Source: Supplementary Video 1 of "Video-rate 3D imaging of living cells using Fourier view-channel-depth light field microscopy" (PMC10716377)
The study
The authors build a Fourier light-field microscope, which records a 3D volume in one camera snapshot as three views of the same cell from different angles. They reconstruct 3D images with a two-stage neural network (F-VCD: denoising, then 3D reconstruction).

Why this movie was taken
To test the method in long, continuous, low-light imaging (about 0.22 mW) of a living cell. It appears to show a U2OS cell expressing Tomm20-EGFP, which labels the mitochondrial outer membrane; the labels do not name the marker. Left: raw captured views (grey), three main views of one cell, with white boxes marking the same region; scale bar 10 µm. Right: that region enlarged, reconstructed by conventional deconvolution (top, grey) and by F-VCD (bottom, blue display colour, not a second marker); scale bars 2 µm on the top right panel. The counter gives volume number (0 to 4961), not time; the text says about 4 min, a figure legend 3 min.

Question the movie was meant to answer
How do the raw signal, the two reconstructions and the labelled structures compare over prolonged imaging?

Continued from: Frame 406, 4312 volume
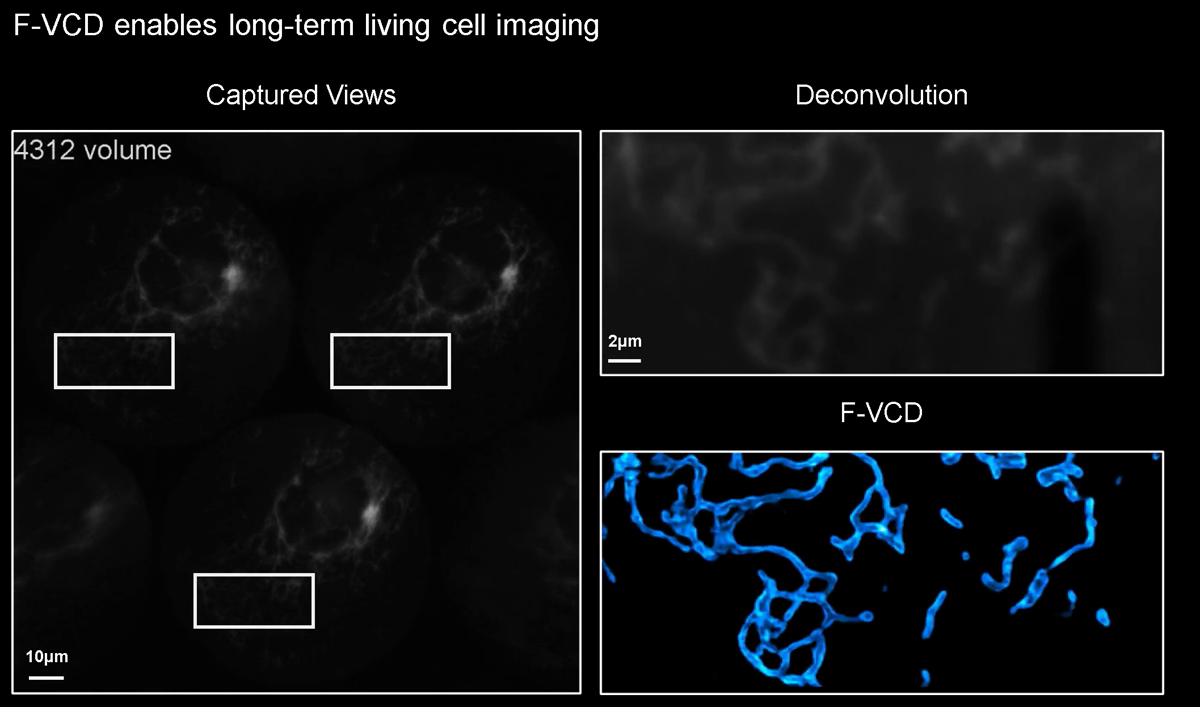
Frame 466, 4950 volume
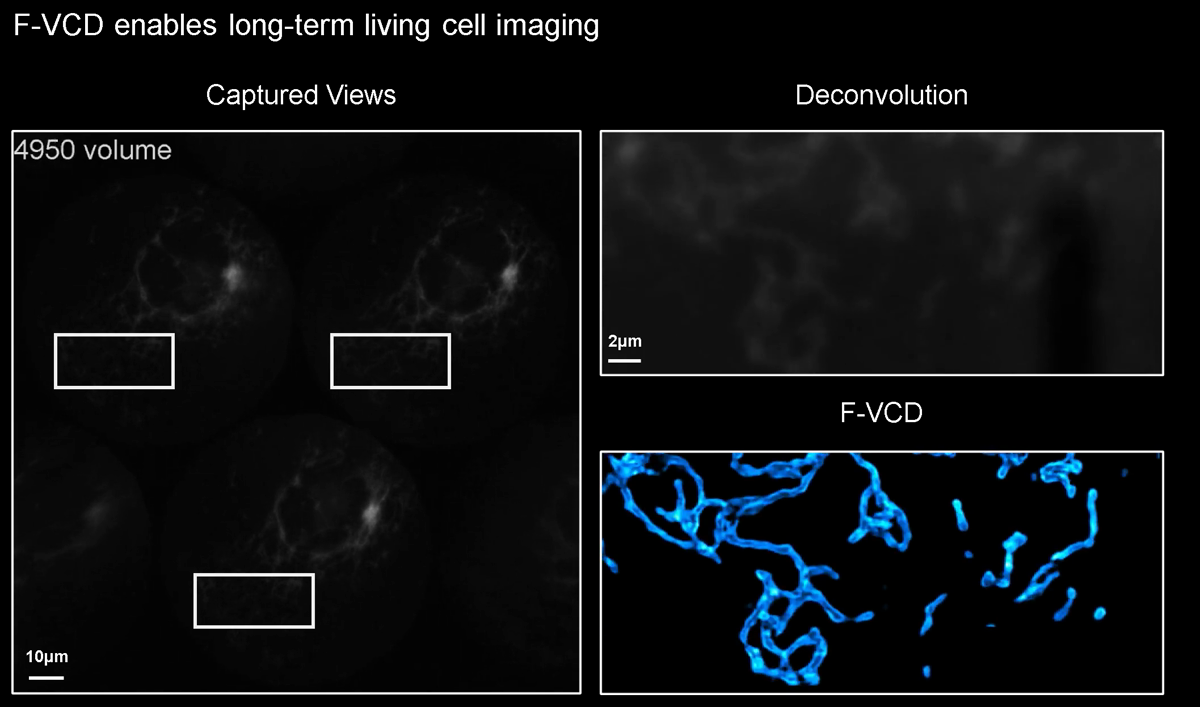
The mitochondria are still rewiring as the recording ends, over roughly 32 s. In the first third, the looped cluster's outer wall opens lastingly between the sideways arm and the lower ring, after a few flickers in F-VCD; deconvolution becomes open there too, so this break is better supported than most at this signal level. Fission and a released contact remain equally possible. About midway, the same cluster's small upper ring opens where the link from the lower branch enters, leaving a fork with a free-ended arm. This persists in F-VCD, but deconvolution is too faint to distinguish Drp1-driven fission from a released contact. The link and sideways arm remain, although the arm's tip comes and goes. Early on, the patch by the lower branch resolves into separate tubules and rings, supporting crowding rather than lasting fusion.

The free rod flattens, bends and finally stands nearly upright without travelling far, as expected if loosely tethered. Late on, the triangular frame's swung-out foot draws back and the frame narrows, suggesting changing tension.

Across the movie, the dense perinuclear mass stays in place while peripheral contacts turn over. EGFP bleaching probably explains the fading raw and deconvolved signal. Persistent slender tubules argue against severe light damage, though outer-membrane shape cannot establish healthy respiration, and F-VCD's late fine breaks remain uncertain.

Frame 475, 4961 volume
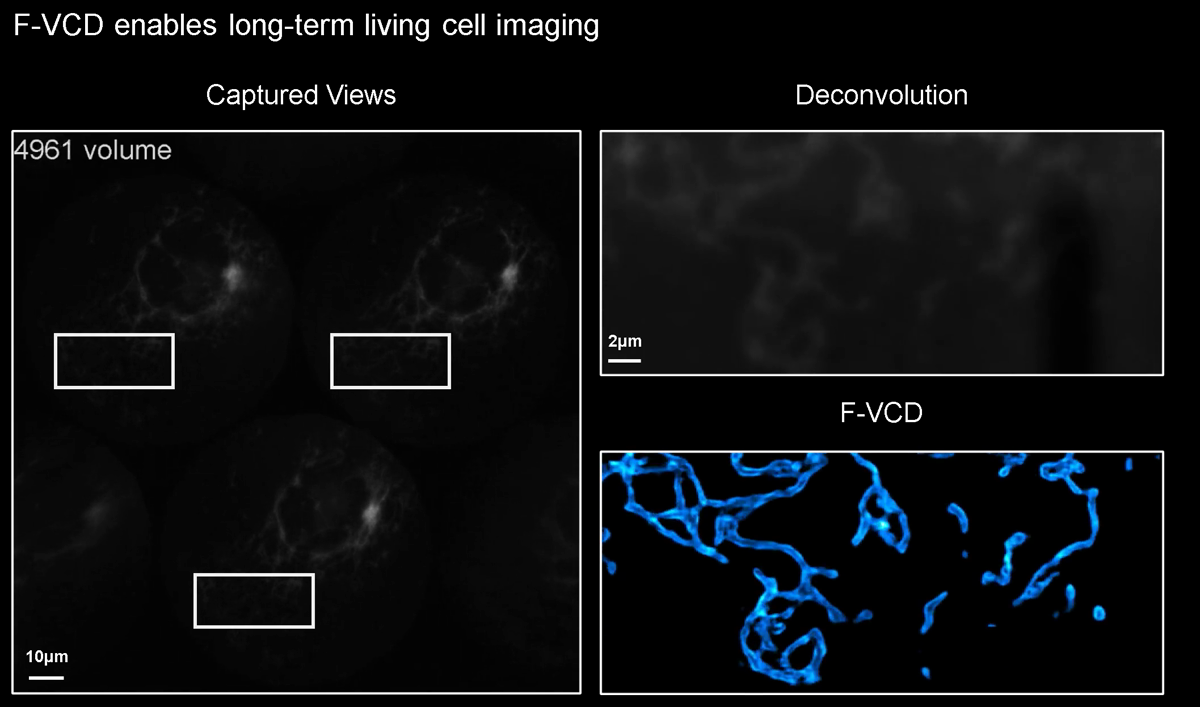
The mitochondrial network shows no dependable rearrangement in this last moment. The counter gives only 11 volumes, roughly half a second, but it stops at 4961 and the raw views freeze while the reconstructions keep changing, so the true interval is probably a few seconds. The link from the lower branch, the looped cluster and its fork all persist. The free rod curves slightly in place, which may be a small bend of a loosely tethered mitochondrion.

The finer links are less certain. The tip of the looped cluster's sideways arm separates, rejoins and separates again. The inner tubule above the lower branch lengthens from a free stub towards the tubule above it, shortens for a moment and ends as a complete strand. Extension and renewed contact could do this, but repeated fission and fusion this fast is improbable; F-VCD is more likely gaining and losing thin links near its detection limit as the EGFP signal weakens. The recording ends with slender tubules and an intact overall architecture, without visible swelling or general fragmentation.

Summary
This cell's mitochondria form a branched peripheral network linked to a dense perinuclear mass, with separate rods nearby. The marker, probably Tomm20-EGFP, reports outer-membrane position, not respiration. In mammalian cells mitofusins and OPA1 join tubules, Drp1 divides them, and motors and ER contacts pull on them.

Over volumes 0 to 4961 (about 4 min at the roughly 50 ms per volume shown by the companion video's clock), the overall layout held while local contacts turned over. A bridge near the arch parted mid-length near volume 570 (about 29 s), and the looped cluster's outer wall opened near 650. A strand joined the oval-ringed and looped clusters at about 1600 and broke at about 2870, having lasted roughly a minute. The companion video follows the arch break and this joining, and labels them fission and fusion. The looped cluster's wall closed again near 2940 and opened lastingly near 4500. An older link, from the lower branch to the looped cluster, was present from start to end while its upper attachment shifted. By 2412 a tubule released from its cluster had apparently joined a free mitochondrion, and soon afterwards the curled mitochondrion took up a neighbouring spot. Tubules stayed slender, without general fragmentation or swelling.

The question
The movie answers this partly. The raw contrast in the boxed periphery falls to about a seventh of its starting value on the displayed scale, most plausibly through EGFP bleaching. Deconvolution follows that loss, to about a sixth: main branches are clear at 0 and 1188, weaker at 2412, and barely above background at 4312 and 4961. It also has a dark strip beside the free mitochondria that hides the exchanged strand, although the raw views show it faintly. F-VCD keeps thin, high-contrast tubules throughout, with the area it draws falling by only about a sixth, and agrees with deconvolution on the main branches, so it preserves readable shape but not label amount. Its moment-to-moment change grows by about 45% as the signal fades: it turned patchy for at most about half a second shortly before 3682, and thin links flickered around 4961. Without an independent reference image, late breaks and joins cannot be verified.

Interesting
Free mitochondria change shape without travelling. The straight rod stays within about 1 µm of its starting place, while others curl, unroll or pivot. They may be tethered to ER or cytoskeleton. I am confident they stay put, less so about tethering. Imaging ER and microtubules together, then depolymerising microtubules, would test it.

Contacts differ in lifetime. A tubule touched the free rod for roughly 20 s, the inter-cluster strand lasted about a minute, and the older link lasted the whole movie. The oval beside the arch and the looped cluster's wall each opened and closed repeatedly at about the same site. This could separate brief contact from fusion, or mark places where fission and fusion recur. Confidence is moderate, because overlap looks similar. Matrix photoactivation would show content mixing; labelled Drp1 would show whether breaks are fission.

Labelled strands cross the dark nuclear area and remain through most of the movie. Mitochondria may lie over the nucleus or in a groove of a lobed nucleus. The strands are visible in the raw views, but their depth is uncertain. DNA and lamin labels with full-cell 3D imaging would decide.

